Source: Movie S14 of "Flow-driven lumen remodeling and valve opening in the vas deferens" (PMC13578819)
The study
The authors apply phenylephrine (PE), a drug that makes smooth muscle contract, to the exposed vas deferens of anaesthetised adult male mice. They film the duct wall and its contents, and use FRET biosensors to follow kinase activity in the wall.

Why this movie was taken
It is one of three matching movies, each for a different kinase (ROCK, PKA, ERK). The mouse carries the ERK biosensor hyBRET-ERK-NES. Intravital two-photon imaging (840 nm excitation) shows one pseudocolour panel: hue gives the FRET/CFP ratio, the readout of ERK activity, and brightness gives FRET-channel intensity (biosensor level). No colour bar is printed; red is presumably high and blue low. The analysis concerns two smooth muscle layers, longitudinal and circumferential, which are not labelled in the frames. The text implies the distal duct. The printed clock, presumably time after PE, runs from 10 to 120 sec in 56 frames, so about 2 s per frame. Scale bar 100 µm.

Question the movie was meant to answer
Does ERK activity in the smooth muscle layers change after PE, and if so where and when?

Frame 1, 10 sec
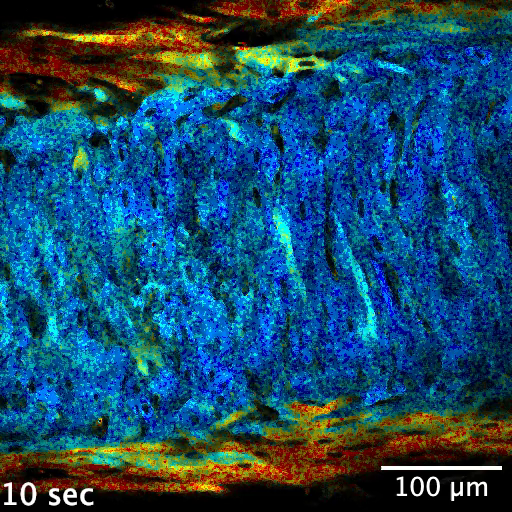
The mouse vas deferens propels sperm with a thick muscular wall: longitudinal fibres shorten the duct and circumferential fibres squeeze it. Normally sympathetic nerves drive both, releasing noradrenaline and ATP. PE engages the noradrenaline arm, partly by acting on α1-adrenoceptors itself and, in the isolated mouse vas, largely by making nerve endings leak noradrenaline (PMC9546997). The receptors couple through Gq to calcium release and myosin activation, and through PKC and Ras–Raf–MEK they can also reach ERK; in mouse aorta PE roughly doubles ERK phosphorylation, and blocking ERK weakens the contraction (PMC8899171). The test here is whether ERK activity shifts within two minutes, and in which layer.

The optical section apparently cuts the curved wall so that longitudinal muscle, its fibres running along the duct, flanks a broad core of circumferential muscle, its fibres running across. Small unlabelled gaps among the fibres are probably nuclei, which exclude the NES-tagged biosensor, though some may be spaces between cells.

At 10 s the layers already differ sharply: the biosensor reports high ERK activity in most longitudinal muscle, though its innermost fibres read intermediate or low in places, and low activity in most of the circumferential muscle, where a few slender cells read higher. This probably reflects different resting ERK tone, but without a pre-PE frame a very early response remains possible, and depth-dependent scattering can bias the ratio. Whether contraction has begun cannot be judged from one frame.

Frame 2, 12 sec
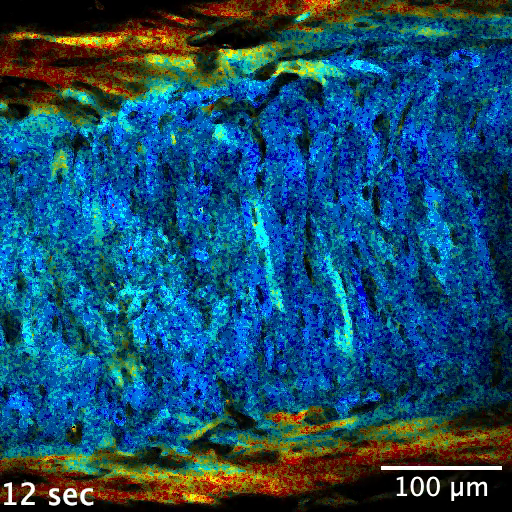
The duct wall is now moving, while ERK activity in its muscle layers stays where it was. In about 2 s the circumferential muscle slid along the duct by roughly 15–21 µm, carrying its slender higher-ERK cells with it. The displacement grew steadily across the wall, from about 13 µm in the longitudinal muscle on one side to about 21 µm near the opposite border, so the wall sheared slightly. Its cells also moved across the duct, by about 2 µm near one border and 7 µm near the other, so the core widened by 2–3%. This stretch was therefore displaced and slightly broadened; its circumferential fibres did not shorten.

PE-driven contraction elsewhere along the duct, pulling this segment, is a plausible cause, since calcium–myosin activation can act within seconds. Breathing or whole-organ drift could also shift it. A tilt, or tissue rising through the focal plane of a curved wall, could produce the broadening, and would help explain why dark gaps became more prominent where the layers meet.

The longitudinal-high, circumferential-low ERK pattern persists without a layer-wide change. So movement precedes any detectable ERK change here, though two frames cannot establish a trend.

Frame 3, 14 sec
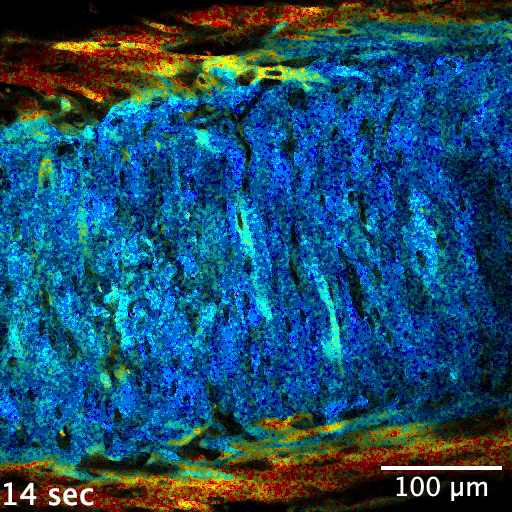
The circumferential muscle is still being carried along the duct, with no sign yet that this stretch is shortening or squeezing. Its slender higher-ERK cells moved another 10–14 µm or so and shifted slightly across the duct, yet kept their spacing, and the width of the circumferential core is essentially unchanged. Pulling by a contracting neighbouring segment remains plausible, as does whole-organ drift. The lower interface moved a little less than the upper one, so slight shear continues.

One slender cell carried its elongated dark spot along with it, and similar ovals now show inside a higher-ERK cell at the layer border. This strengthens the reading of such spots as nuclei excluding the biosensor. The ovals' new visibility also suggests some movement through focus, which could help explain the changing gaps between layers.

ERK activity shows no layer-wide shift: it remains high in the longitudinal muscle and low in the circumferential muscle, so motion is still outpacing any ERK response.

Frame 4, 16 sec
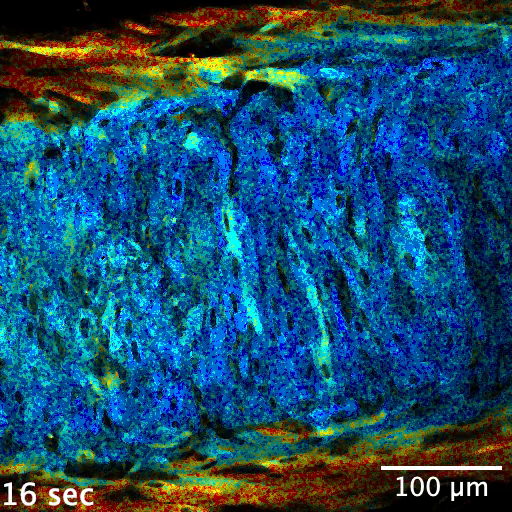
The circumferential muscle is still moving along the duct almost as a block, without measurable shortening of its own. Its nuclei and slender higher-ERK cells shifted together by another 9–11 µm, slightly less than before, with spacing and core width nearly preserved. Steady pull from muscle contracting elsewhere fits this, though organ drift still does too.

The dark cleft between circumferential bundles travelled with its neighbouring cells, so it is a real tissue structure, probably a connective-tissue septum or small vessel. Where it meets the longitudinal layer it now looks wider, either because the bundles are being pulled apart slightly or because a deeper or shallower part has come into view. More oval, probably nuclear, gaps have also appeared, which favours some focal shift.

One slender cell looks brighter, but its ratio is not clearly higher, so this gives no evidence of ERK activation. ERK activity remains high in the longitudinal muscle and low in the circumferential muscle.

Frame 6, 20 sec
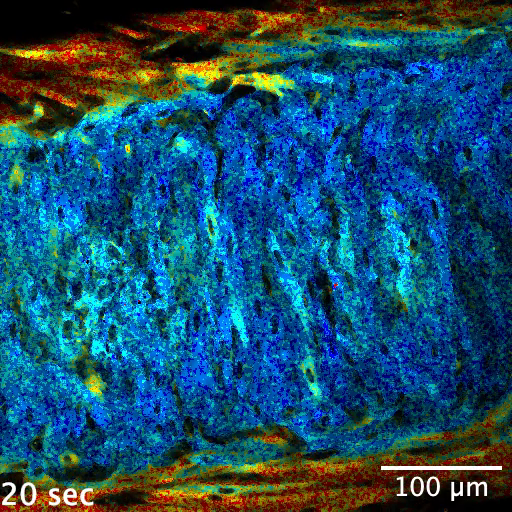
The circumferential muscle is still carried along the duct, but the movement is now uneven. For about 2 s its nuclei slowed to a 3–5 µm shift along the duct, with 1–3 µm across it. They then slid roughly 10 µm lengthwise. This weakens my earlier "steady pull": intermittent traction from muscle contracting elsewhere could do this, and so could breathing or organ drift. Cells near one border again moved slightly farther outward at first, so the core is, if anything, a percent or so wider; local squeezing is not evident.

The tissue is probably also moving through focus. One slender cell lost much of its bright cytoplasm but kept its nuclear gap, while a neighbouring patch became a longer, fibre-like streak and a cluster of circumferential cells showed crisper outlines. The mid-core ratio is a trace higher, most clearly in that cluster, which could be newly sectioned cells as easily as early ERK activation.

Across the layers, the longitudinal-high, circumferential-low ERK difference holds at 20 s.

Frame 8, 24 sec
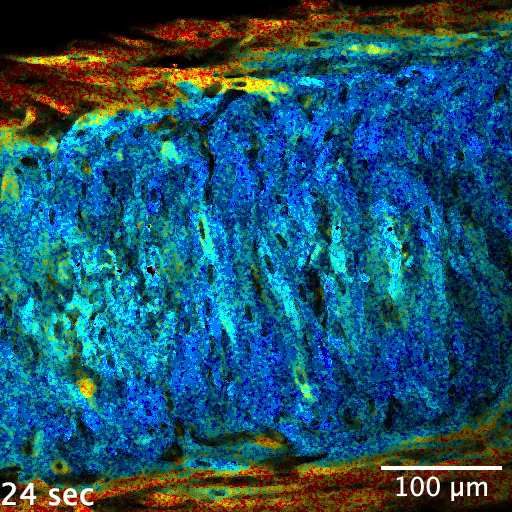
The circumferential muscle paused and then lurched, which fits intermittent traction rather than a steady pull. Its slender higher-ERK cells held almost still for about 2 s, then slid roughly 7–8 µm along the duct and 2–4 µm across it. Some cells near the upper layer border moved farther across than those deeper in the core, so the block may have been compressed slightly. The change is only a few percent, too small to call squeezing, and breathing or organ drift could still cause the slide.

With the lurch, dark gaps at both layer borders narrowed or disappeared. The layers may have been pressed together, but new nuclear gaps and sharper cell outlines suggest the tissue also moved through focus.

Patches of the mid-circumferential muscle now report slightly higher ERK activity, while the longitudinal muscle stays high. This could be the beginning of a response or newly sectioned cells, so it needs to persist and spread. Tiny black specks in the brightest cells are probably saturated or excluded pixels, not nuclei.

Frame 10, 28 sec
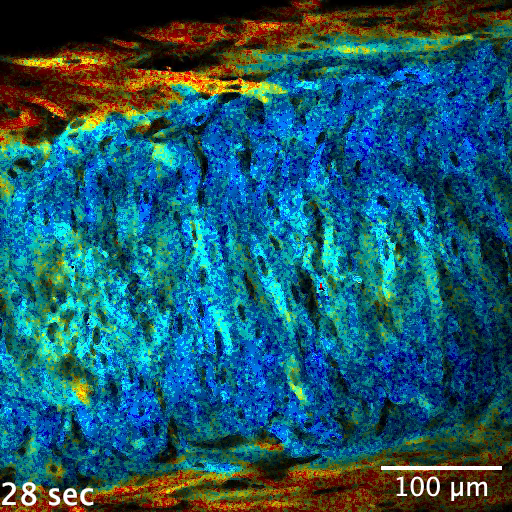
The circumferential muscle may be starting to raise its ERK activity, patchily and in mid-wall cells. The slightly higher ratio noted at 24 s has persisted and broadened, reaching a cluster of cells at one end of the field and thin fibre-like streaks farther along the duct. Circumferential cells near both layer borders mostly stay low, and the longitudinal muscle stays high. α1-receptor signalling to ERK could do this, but the slender cells I can follow individually have not clearly risen. Most of the dark specks in the brightest cells have also vanished, so part of the gain may still come from newly sectioned cells.

Traction on the wall remains intermittent. The deeper circumferential cells recoiled by 2–3 µm, then slid 7–8 µm along the duct, while cells near the upper border recoiled less. The slight compression suggested at 24 s continued: the core narrowed by about another 1%, reversing part of its earlier widening. That is still small enough for tilt or refocusing, so it is not yet evidence of squeezing.

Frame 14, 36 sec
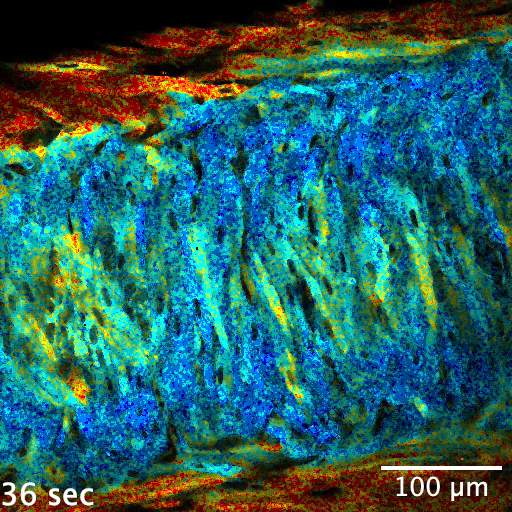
Circumferential muscle cells are now raising their own ERK activity, about half a minute into the clock. The slender cells I can follow shifted stepwise toward a higher ratio: one mid-wall cell and another farther along the duct went from modest to clearly high along much of their length, and the patch at one end of the field intensified. Because these cells kept their identity while their ratio climbed, newly sectioned tissue no longer explains the whole gain, though some streaks still probably entered focus. PE acting through Gq, PKC and Raf–MEK is the likely route; stretch-activated ERK is another possibility.

The rise is uneven. Circumferential cells near the layer borders mostly stay low, while the longitudinal muscle remains high with no clear trend, perhaps near the top of the display range.

Lengthwise movement has eased: the core recoiled about 3 µm, then slid onward for a net shift of roughly 4 µm. Across the duct, cells near the upper border moved farther inward than those near the lower one, so the core narrowed by about 2–3% in 8 s. It is now 3–4% narrower than at 20 s, roughly back to its width at 10 s. The ERK rise therefore coincides with a modest narrowing, which could be weak shortening of these fibres, recoil from the early stretch, or the wall tilting through focus.

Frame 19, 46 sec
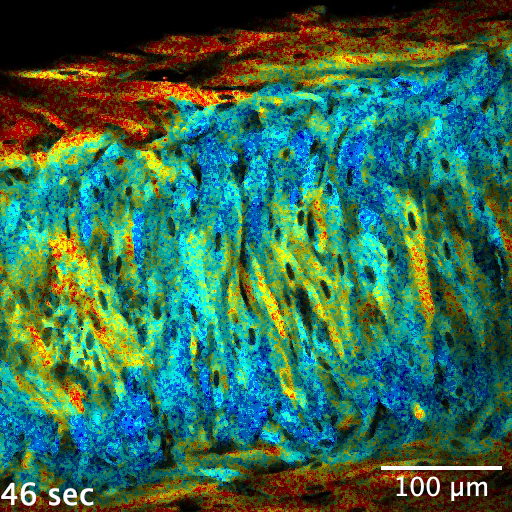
The circumferential muscle's ERK response is now spreading from scattered cells to much of the layer, while traction has nearly stopped. Over 10 s its cells slid only about 1–4 µm along the duct and a few micrometres across it, yet their ratio rose progressively. The slender cells seen earlier became high along most of their length, neighbours between them followed, and the patch at one end intensified. With the same nuclei still in view, this is much harder to blame on newly sectioned tissue.

Cells respond unequally: one mid-wall cell rose while the cell beside it stayed low, suggesting differences in receptor number or signalling threshold. Border cells lag, though many have moved from low to intermediate. If the mid-core lies deeper in the wall, as the section geometry suggests, PE simply diffusing inward from the surface does not explain this order.

Longitudinal muscle stays high without a clear trend. Core width changed by only a few percent at most, so ERK activity is rising without obvious squeezing here.

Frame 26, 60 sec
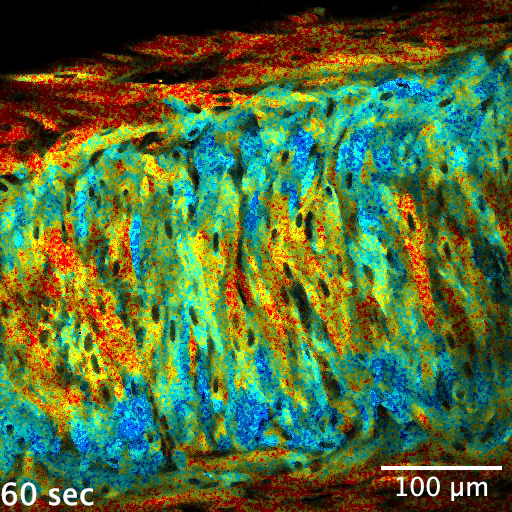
The circumferential muscle has moved from scattered ERK activation to a layer-wide but mosaic response. Over 14 s its ratio climbed cell by cell without falling back: the slender cells are now high along most of their length, mid-core neighbours have joined them, and many border cells have reached intermediate levels, though low clusters remain at both borders.

One thin spindle stays low throughout, pressed against a cell that turns strongly high. Such sharp contrast argues against bleaching or a field-wide ratio drift, and suggests that each cell sets its own response, probably through α1-receptor or Raf–MEK levels. The spindle may also be a different cell type.

The longitudinal muscle now looks slightly higher too, so my "no clear trend" may need revising, but it sits near the top of the display range.

The wall was not still. Between 48 and 54 s the core jerked about 5 µm along the duct, 7 µm back and 8 µm forward again, then recoiled about 3 µm by 60 s. Such to-and-fro jolts fit breathing or brief tugs from elsewhere better than a sustained pull. They nearly cancelled, leaving a net shift of 1–3 µm and a core only about 0.5% narrower. The ratio rose smoothly through the jolts and the quiet seconds alike, so ERK does not follow individual movements, although static tension remains possible.

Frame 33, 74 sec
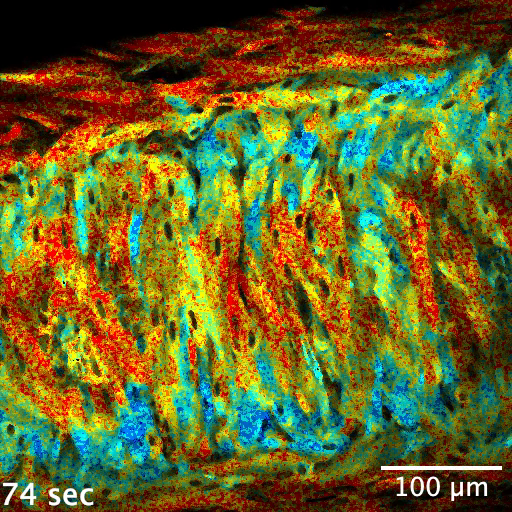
The ERK response is now filling in most of the mid-core and reaching part of the circumferential muscle's border. Over 14 s the ratio climbed gradually, and cells between the earliest responders went from intermediate to high, so the activated mid-core looks more continuous than mosaic. One arched bundle near the upper border rose from low-to-intermediate to mostly high around the same nuclei, so refocusing is unlikely to explain it.

Across a dark cleft from that bundle, cells at a similar distance from the longitudinal layer stay largely low. Position in the wall therefore does not fully set response timing; bundles may differ in receptor level, drug access or gap-junction coupling, though the frames cannot separate these. The low spindle remains low, while a similar cell nearby rises slightly. Clusters at the lower border also lag.

The innermost longitudinal fibres now read higher too, supporting a modest rise there; the rest is near the display ceiling.

The core drifted a few micrometres onward until 68 s, then jerked about 7 µm back toward its starting position by 70 s and stayed there, for a net shift of only about 1 µm. Its width changed by less than 1%, so strong ERK activation continues here without visible squeezing in this interval.

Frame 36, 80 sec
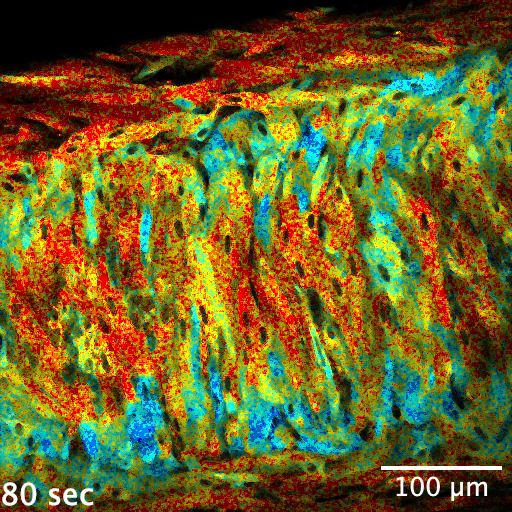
The circumferential muscle is holding its high ERK activity while the wall gives way backward. For about 4 s its nuclei shifted only 1–2 µm; then, within about 2 s, the core slid 7–11 µm along the duct, opposite to its early slide. Like the backward jerk at 70 s, this fits easing traction or relaxation of muscle elsewhere, as well as breathing or drift. The longitudinal fibres on one side moved about 6 µm, so the layers sheared again. Core width and nuclear spacing barely changed, so this stretch is still not visibly squeezing.

The mid-core ratio stays high, with at most a slight further gain, suggesting that its rise is slowing; the borders are still climbing. No field-wide ERK change accompanies the lurch, although six seconds is too short to exclude a delayed stretch response.

The low mid-core spindles and lower-border clusters remain low after moving with their neighbours, so their weak response belongs to those cells or bundles. A nucleus emerging inside an intermediate cell before the slide points to some focal shift, making small gains near the upper border uncertain.

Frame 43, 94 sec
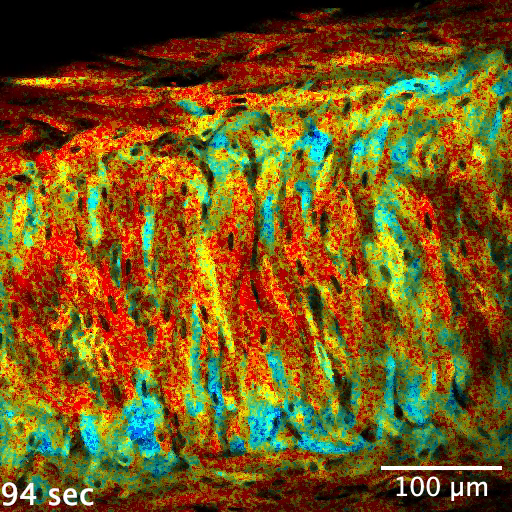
The circumferential muscle's ERK response is still growing, but its front has moved outward: over 14 s the mid-core gained only a little and became more uniformly high, while cells near the borders gained about twice as much. Cells next to the upper border, including some toward the far end of this stretch, gradually went from low or intermediate to intermediate or high. Innermost longitudinal fibres rose again too.

The holdouts keep their identity: the thin mid-core spindles, cells across the upper dark cleft and the lower-border clusters remain well below their neighbours. Several have shifted from very low to merely low. If that persists, they are probably weak or late responders rather than cells lacking the pathway.

The lurch before 80 s did not start a new phase of ERK activity. The core moved about 4 µm the opposite way, then crept back, ending up a few micrometres farther on in its upper half and almost unmoved near the lower border. Core width changed by under 1%, so ERK activation continues here without visible squeezing, consistent with sustained receptor signalling, though static tension could contribute.

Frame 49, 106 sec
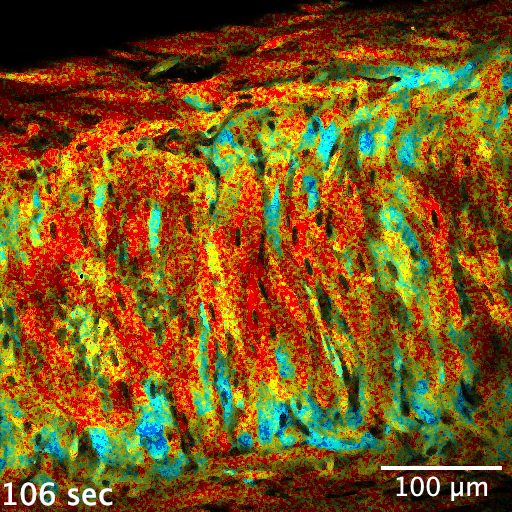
The circumferential muscle's ERK response is consolidating: the mid-core stays high with little further gain, while recruitment creeps into the lagging bundle across the upper dark cleft. Over 12 s, that bundle's inner side shifted gradually from intermediate toward high, and its arched outer cells became more mixed, though a low pocket remains. My earlier contrast across the cleft therefore reflects delay at least as much as inability to respond. Slower receptor-to-MEK signalling or later drug access could explain it.

The lower-border clusters and clearest mid-core spindle remain low, so recruitment is still incomplete.

The wall held almost still for about 6 s, slid 3 µm and partly recoiled. Then, in the last 2 s, the core slid about 4 µm along the duct, again in the backward direction, while its upper border moved about 3 µm outward and its lower border hardly at all, widening the core by about 1%. The bundle's rise began before this movement, so the slide did not trigger it. Another low spindle partly turned intermediate only around the slide, when structures also changed focus, so its apparent gain is doubtful. There is no visible squeezing.

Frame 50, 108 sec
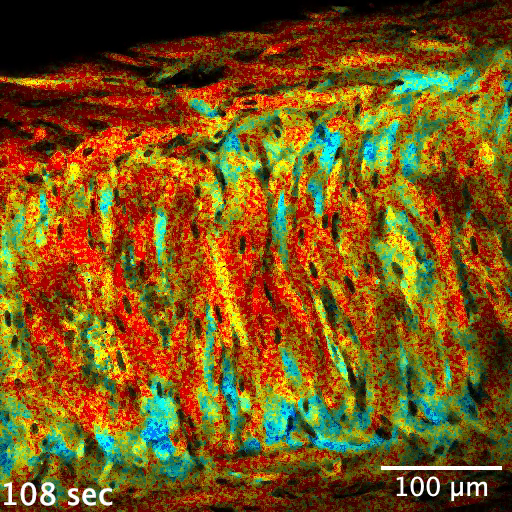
The backward slide that began just before 106 s is continuing, and the circumferential muscle rocks back across the duct. Over 2 s its nuclei moved about 4–6 µm along the duct and the upper longitudinal muscle 3–4 µm, so any shear between layers is small. Cells near the upper border also moved about 4–5 µm inward, and those in the deeper core and near the lower border about 2 µm, so the core narrowed by a little over 1%. Because this almost exactly undoes the widening of the previous 2 s, it reads as a to-and-fro deformation, such as a breath, pressure from the longitudinal layer or a tilt through focus, rather than the start of squeezing.

ERK activity does not visibly shift with this movement. The slender low spindles and lower-border clusters travel with their neighbours and stay low, and the lagging bundle across the cleft stays mixed. One mid-core spindle suddenly looks longer at a nearly unchanged ratio, which favours newly sectioned cytoplasm over fresh activation.

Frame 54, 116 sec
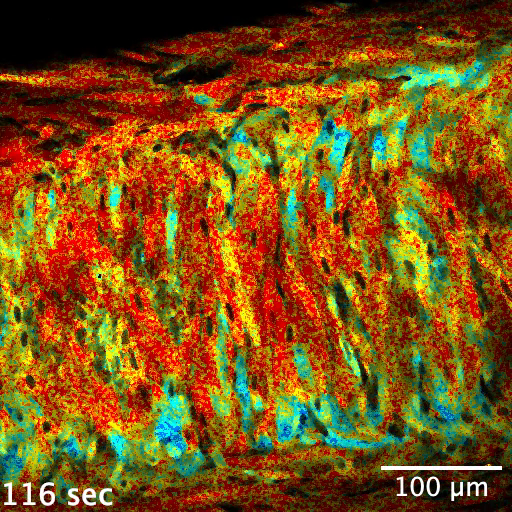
The circumferential muscle shows no squeezing here: the slight narrowing seen at 108 s has not lasted. Over 8 s, cells near the upper border moved back outward by about 2–3 µm, with some back-and-forth, and lower-border cells by about 1 µm, so the core regained roughly the 1% it had lost. That narrowing was therefore probably passive deformation or tilt, not sustained shortening of these fibres.

Lengthwise movement stays intermittent and still runs back toward the starting position. Mid-core nuclei crept only 1–2 µm for about 4 s, then slid about 8 µm over the next 4 s. Part of the upper longitudinal muscle followed by only 2–3 µm, so the layers sheared again. Easing contraction elsewhere, breathing or drift remain possible.

ERK activity shows no new layer-wide step: the mid-core stays high, apparently near a plateau on this display, and the lower-border clusters stay low. The bundle across the cleft remains mixed. Some low spindles look shorter, but changing cell outlines favour altered sectioning over recruitment.

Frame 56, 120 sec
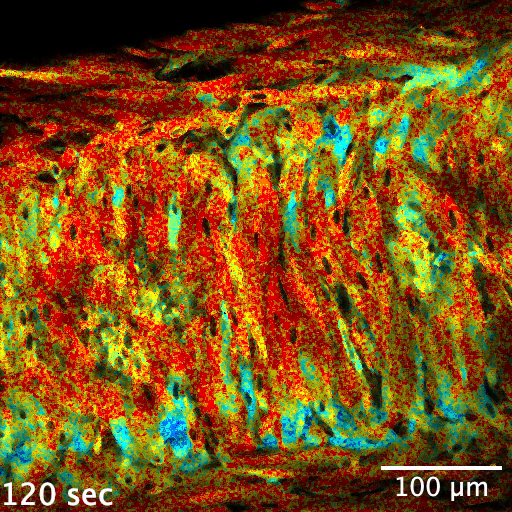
The circumferential muscle ends this recording in a high-ERK plateau, with no new activation in the last 4 s. Its mid-core and the longitudinal muscle stay high, while the lower-border clusters keep their low ratio as they move. The bundle across the upper cleft remains mixed. One upper mid-core spindle edges from low toward intermediate, but its nucleus appeared at the same time. Nuclei also came and went in the patchy region at one end, so refocusing could explain both its patchiness and the spindle's change.

The lower core crept about 3 µm along the duct, the upper core only 1–2 µm, with no sustained narrowing in this interval.

Across the movie, ERK activity rises mainly in circumferential cells, faintly from 20–24 s and clearly from about half a minute, spreads unevenly over the next minute, then levels off. α1–Gq–PKC–Raf–MEK signalling is the likely cause, with unequal receptor or pathway levels probably producing the mosaic. Longitudinal muscle starts high and gains modestly. Without pre-PE or vehicle records, PE dependence remains inferred. The functional effect is unresolved: the core widened during the early slide and then narrowed by about 5% between 20 and 60 s, which may be weak shortening or only recoil and tilt, and no strong squeeze followed.

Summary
The wall of the vas deferens moves sperm by combining longitudinal shortening with circumferential squeezing. PE stimulates α1-adrenoceptors, partly by releasing noradrenaline from nerve endings (PMC9546997), which can drive calcium-dependent contraction and, through Gq, PKC and Raf–MEK, probably ERK. At 10 s the longitudinal muscle already reads high and most circumferential muscle low. By 20 s the circumferential core had slid about 50 µm along the duct with little ERK change. Slight mid-core gains at 20–28 s became clear in trackable cells by 36 s. They spread as a mosaic through 46–60 s, filled most of the core by 94 s and approached a plateau by about 100 s in the mid-core, while the borders crept on and some clusters and spindles stayed low. The slide reached about 75 µm by 60–68 s, with to-and-fro jolts of 5–8 µm. From 70 s the core moved back in steps, by almost 40 µm in all, so the displacement is partly reversible. That fits changing traction from elsewhere, relaxation or organ drift. The core widened by about 4% during the early slide, narrowed by about 5% between 20 and 60 s, then changed little. This may be weak shortening of its fibres, elastic recoil or tilt through focus; no strong squeeze is visible.

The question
The movie answers it partly. ERK activity clearly rises in the circumferential layer: it is mostly low at 10 and 20 s, patchily raised at 46 s, mostly high at 94 s and still high at 120 s. The mid-core leads, reaching the middle of the display range at about 48 s; both border zones follow about 12 s later, and one upper bundle and some lower-border clusters are slower still or stay low. The longitudinal layer is mostly high from the start and gains modestly, mainly in its innermost fibres, but it sits near the presumed display ceiling, so its response is poorly resolved. The matching ROCK and PKA movies also rise over two minutes, so a shared optical drift needs a vehicle control, but cells that stay low beside high ones argue against it here. Without pre-PE, vehicle or MEK-inhibitor records, the movie cannot prove that PE caused the rise or exclude a longitudinal response before 10 s.

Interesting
1. Neighbouring circumferential cells end with sharply different ERK activity. This could reflect receptor or pathway levels, weak coupling or another cell type. The mosaic is well supported, its cause unknown. Test by registering three-dimensional stacks, then staining the same cells for α1A-receptor, phospho-ERK and cell-type markers.

2. ERK rises from mid-core toward the borders, with a sharp difference across one cleft. The matching PKA movie, in another field, shows the reverse: the wall's flanks read high first and its mid-core last. Simple inward diffusion of PE fits the PKA order but not the ERK order, so innervation, blood supply or bundle-specific signalling might set the latter. I am confident of the orders, less of the reason. Test by comparing surface with intravascular PE while imaging a fluorescent tracer and both sensors at several depths.

3. Fast sliding precedes the ERK rise, and ERK then climbs smoothly through both quiet periods and jolts. The ROCK and PKA movies also begin with rapid displacement that soon slows, so early movement probably belongs to the PE response or its application rather than to chance drift. ERK may help sustain tone rather than start contraction, since blocking ERK weakens PE-evoked force in mouse aorta (PMC8899171), or it may respond to early stretch, although bladder distension did not activate ERK in detrusor muscle (PMC5112504). The timing is fairly secure, the link speculative. Test with a MEK inhibitor, and by stretching without PE, while recording calcium, force and ERK.

